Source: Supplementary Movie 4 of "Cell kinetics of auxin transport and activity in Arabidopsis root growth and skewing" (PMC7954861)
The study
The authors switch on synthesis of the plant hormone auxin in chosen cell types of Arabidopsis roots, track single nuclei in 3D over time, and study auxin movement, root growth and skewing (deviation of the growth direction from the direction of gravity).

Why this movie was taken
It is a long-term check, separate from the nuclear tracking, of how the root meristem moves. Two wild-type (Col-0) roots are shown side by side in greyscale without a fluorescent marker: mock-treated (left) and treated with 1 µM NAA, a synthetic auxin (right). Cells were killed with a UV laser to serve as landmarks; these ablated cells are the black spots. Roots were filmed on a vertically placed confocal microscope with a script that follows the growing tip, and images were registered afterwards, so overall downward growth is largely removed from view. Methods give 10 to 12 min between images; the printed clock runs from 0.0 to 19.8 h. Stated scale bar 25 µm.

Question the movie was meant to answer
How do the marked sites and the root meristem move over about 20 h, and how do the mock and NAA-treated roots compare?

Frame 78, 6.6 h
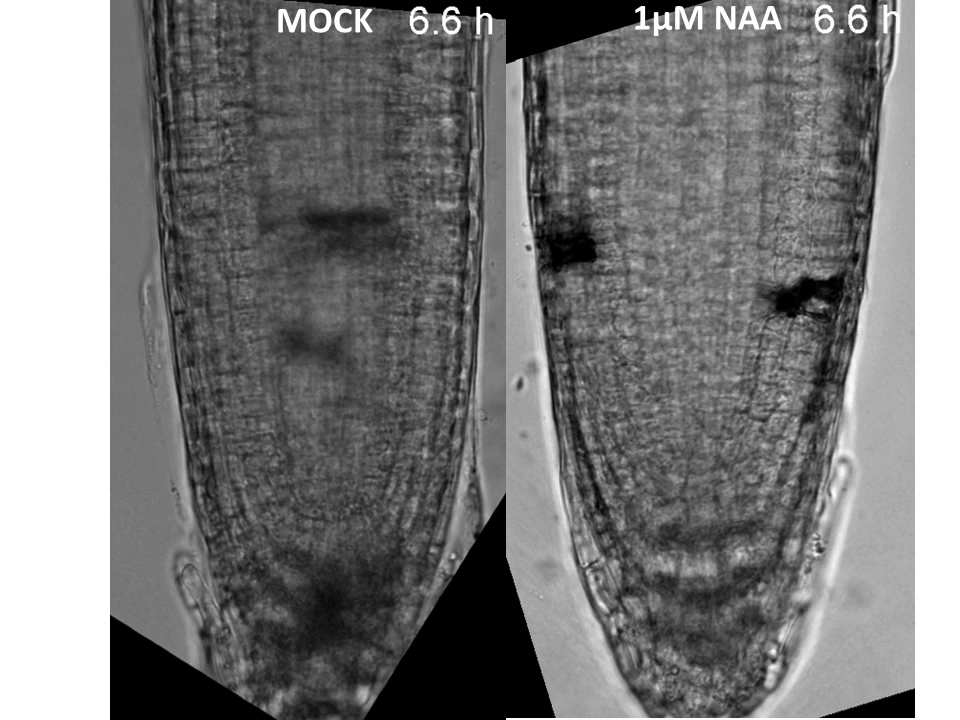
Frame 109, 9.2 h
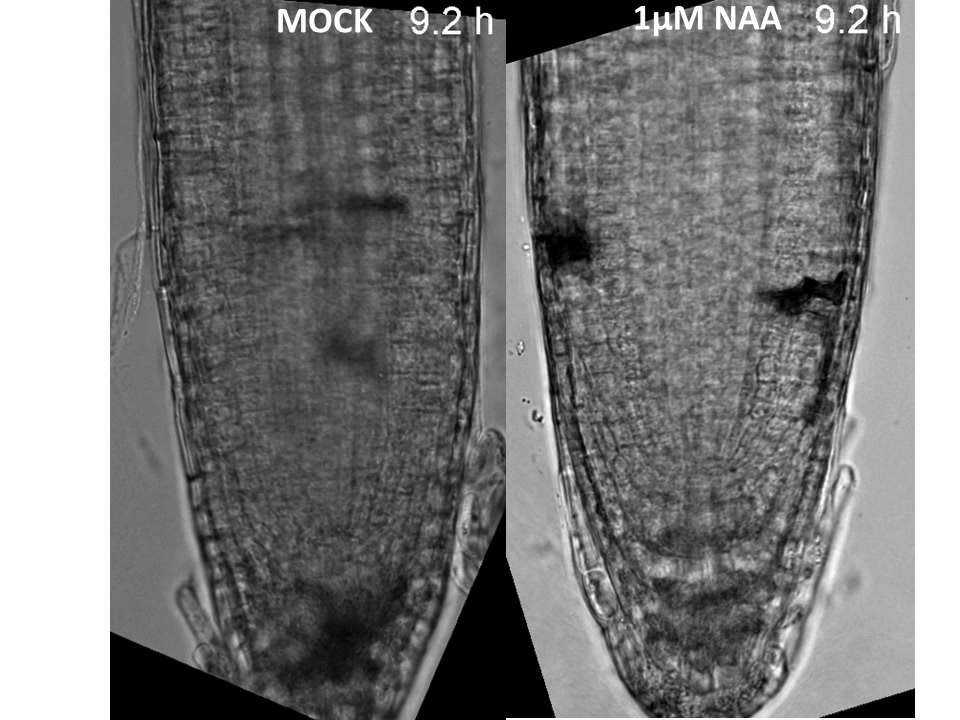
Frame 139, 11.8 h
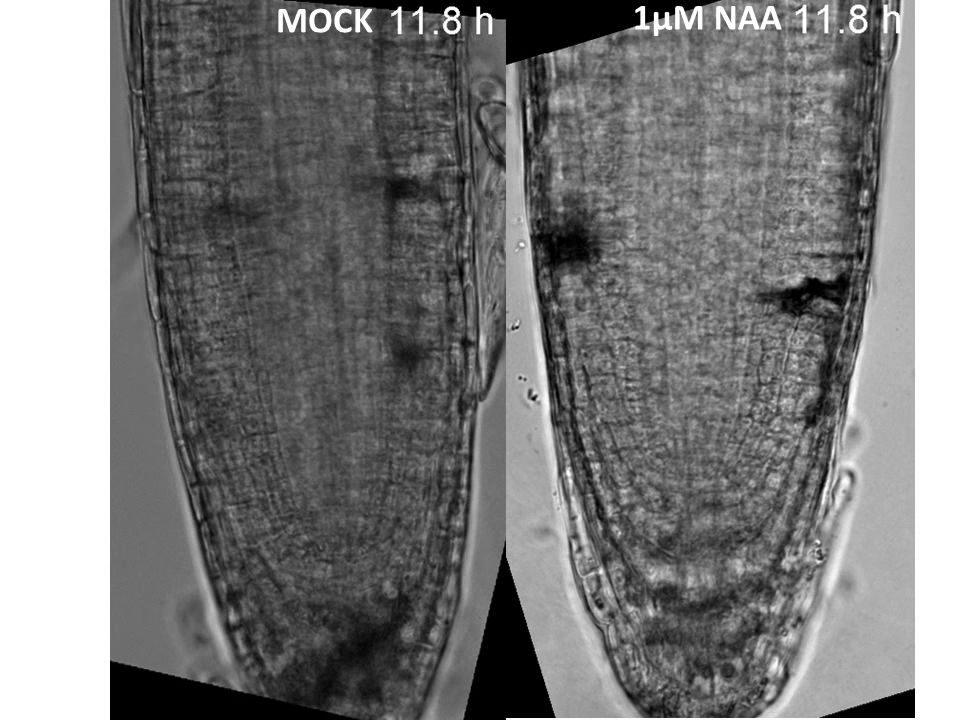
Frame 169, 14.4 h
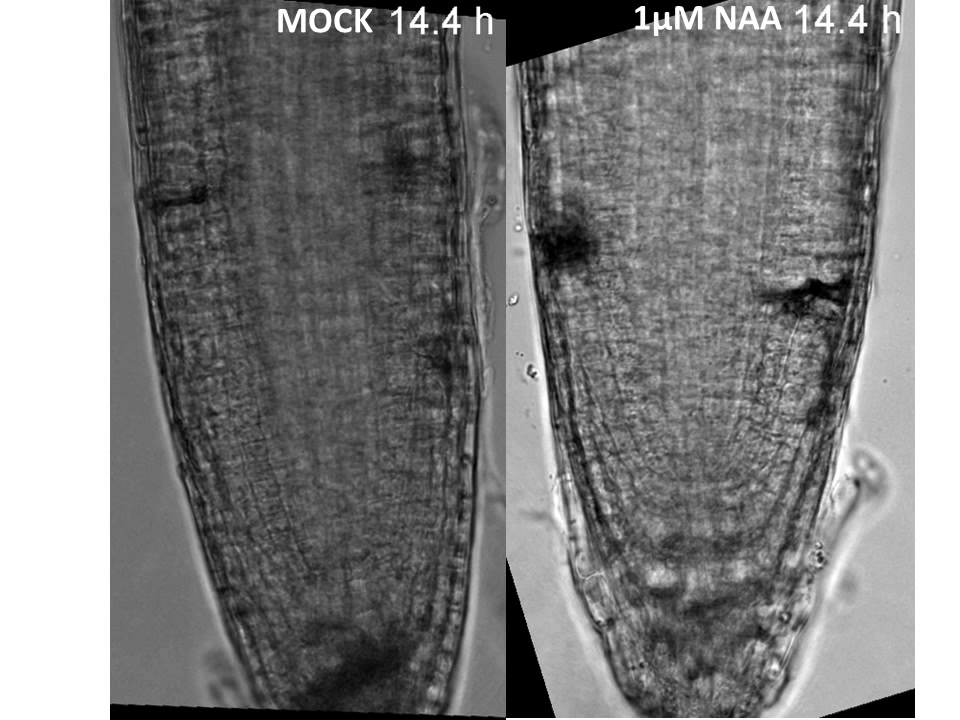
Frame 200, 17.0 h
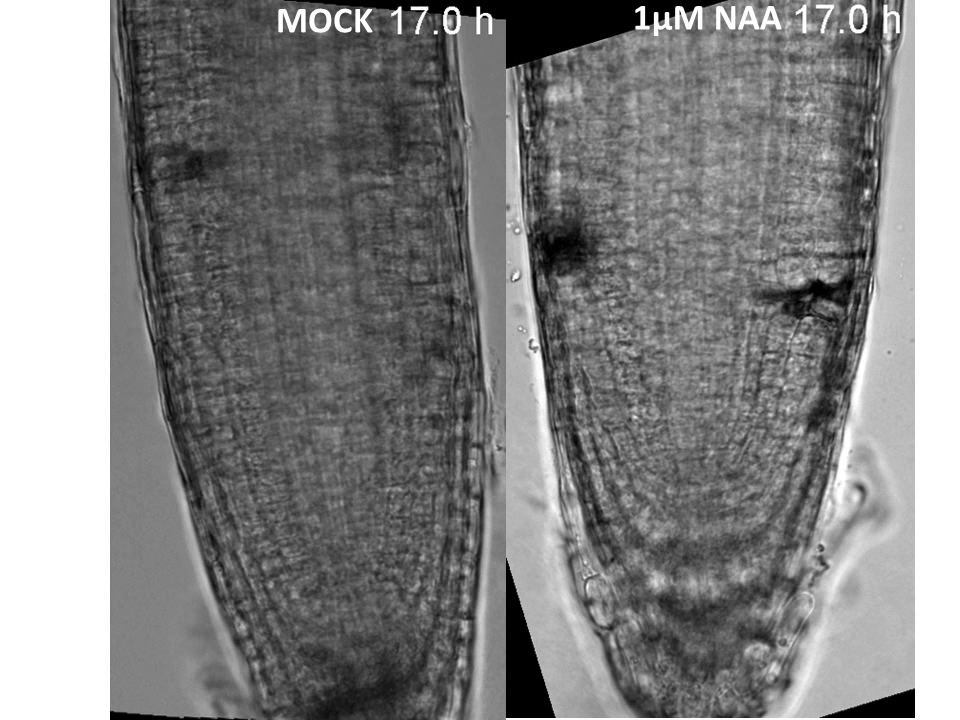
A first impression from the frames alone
Axial turning comes as an episode that coincides with the tip's swing and then nearly stops. The lower paired site drifts slowly to about 8.4 h, crosses the midline, then reaches the other flank by about 14 h. The projected motion of steady rotation is fastest at the midline, yet this site creeps there and speeds up afterwards, so the turn itself probably accelerates. A rough arcsine estimate gives under 10 degrees per hour before 8.4 h and clearly more afterwards, with a total nearer 140 to 150 degrees than a full half turn. From 14.4 to 17 h the single site hardly changes place, when the borders also stop rotating. Turning and reorientation may therefore be one event. Two guesses: helical differential growth produces both, or the tip rolls like a pencil along glass or agar as it swings sideways. Rolling needs a pivot only a couple of root widths above the landmarks, which could lie in the elongation zone.

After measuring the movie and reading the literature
Root tip rolls while changing direction, then slows
One untreated Arabidopsis root tip rolled roughly a third of a turn about its long axis in about 14 hours and appeared to stop near the time its growth direction settled, but it was already rolling, the same way round, while the tip was swinging in the opposite direction, so the two motions do not look like one rigid event.

What cannot be settled comes first. The movie has no z-stack, no contact face and no raw stage track, so the cause of the roll is untested. The site tracks near the root's flanks are insensitive, and two used hand-placed windows.

The mock root really does roll. Two killed-cell sites (A, C) travel left to right while a third (B), in nearly the same row as A, travels right to left and passes it. Registration shifts or in-plane rotation cannot do that. Two sites in the NAA root shift only slightly, both outward.

The first reader saw slow roll, then faster roll, then a near stop. The faster phase holds in 3 of 3 sites if the model allows a stop, and in 2 of 3 if it does not. A likely focus change near 9 h is a caution. The stop, near 13 h, is supported by A and B but not by C. The total is 89-130 degrees for C by radius, about 144 in the joint fit, so the reader's 140-150 is possible but not fixed.

The claim that roll is an episode tied to the tip's swing fares less well. All three sites already roll in the first four hours, at about 6-11 degrees per hour. In those hours the tip swings outward by about 9 degrees; after 4.4 h it swings back by about 32. The roll keeps one sign in 3 of 3 sites. Simple rolling about a fixed pivot predicts a reversal. A moving pivot, slip, or a border angle that misrepresents the contact segment could rescue it. In the reader's favour, swing and roll both quicken after 4.4 h and end within about one to two hours of each other.

The Movie 7 mock root repeats roll with swing, in one spot tracked by a guided window. There the evidence is mixed. Two intervals roll at 12-17 degrees per hour with almost no swing, yet the fastest roll falls in an interval of fast swing, and both motions go one way. The Movie 5 mock root has no trackable spot.

The source paper shows opposing motion and circular arrows and calls it skewing; its figure of this movie ends at 3.6 h. I found no roll rate or comparison with tip direction. Tip rotation accompanying skewing is long known, and rolling without slipping has been suggested in print. What is left is an hourly record, in one root, of one-way roll through a swing reversal.

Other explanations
1) Rolling without slip, roll and swing one event (about 25%). For: shared rise after 4.4 h and similar end in Movie 4; one-way roll and one-way swing in Movie 7, with peak roll in an interval of fast swing. Against: in Movie 4 the swing is about +9 deg then -32 deg while roll keeps its sign; in Movie 7 two intervals roll fast with almost no swing. Not excluded if the pivot moves, slip occurs, or early border rotation does not represent the contact segment. Its sign prediction needs the contact face, which could not be found.
2) Near-constant roll, with focus, radius and window effects making the 'episode' and stop (about 20%). For: A needs no rate change without a stop; C does not need a stop; guided windows; focus change near 9 h. Against: joint residual 0.055 for constant rate, 0.052 constant with stop, 0.041 two rates, 0.034 two rates with stop; residuals are correlated, so no significance is claimed.
3) Registration artefact for the whole motion: rejected, since a shift or in-plane rotation cannot move sites in nearly one row in opposite directions. A registration effect on the border plateau after 15 h, at almost exactly zero, remains possible; in-panel tilt is also flat (4.7-5.0 deg).
4) Gravitropic recovery from tilted mounting (small remainder): explains the later swing, not the roll or the early outward swing.

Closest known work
Nearest: PMC9187721 (opened), root-waving mechanics. It notes periodic twisting of the free zone seen experimentally and says the authors believe the rotation is rolling without slipping of the root tip, left for future work. Same as the first reader's rolling guess; differs in open agar surfaces and no roll measurement in the passages read.
PMC3276130 (opened): skewing is often accompanied by rotation of the root tip about its axis, and waves may alternate left and right cell-file rotation (citing Okada and Shimura 1990, Buer 2003). Same link of roll and direction; differs in not being hourly tracking of marked cells.
PMC11579438 (opened): cell-file rotation, circumnutation and skewing tied to microtubules in the elongation zone.
PMC5498147 (opened): the microscope method, roots between glass and agar; my keyword search showed no axial rotation.
Not opened: Okada and Shimura 1990, Thompson and Holbrook 2004.
Left as new: only the hourly time course, with one-way roll through a swing reversal, in one root.

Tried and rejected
Texture flow as a roll meter fails its positive control (zero at 2-8 h during known rolling), so its zero after 17 h is no evidence for a stop. The first Movie 7 spot track locked onto the root edge and was discarded; a check used a hand-guided window. Width in a check is overestimated, so only tilt was used; early tilts may be a few degrees low. Border angles of about 3.5 deg after 15.2 h rest on about 25 points and were replaced by zero, which makes the late border plateau partly an assumption. Free late rate of -4.3 deg/h in the joint fit is not claimed as reverse rolling. Movie 5 was only viewed.

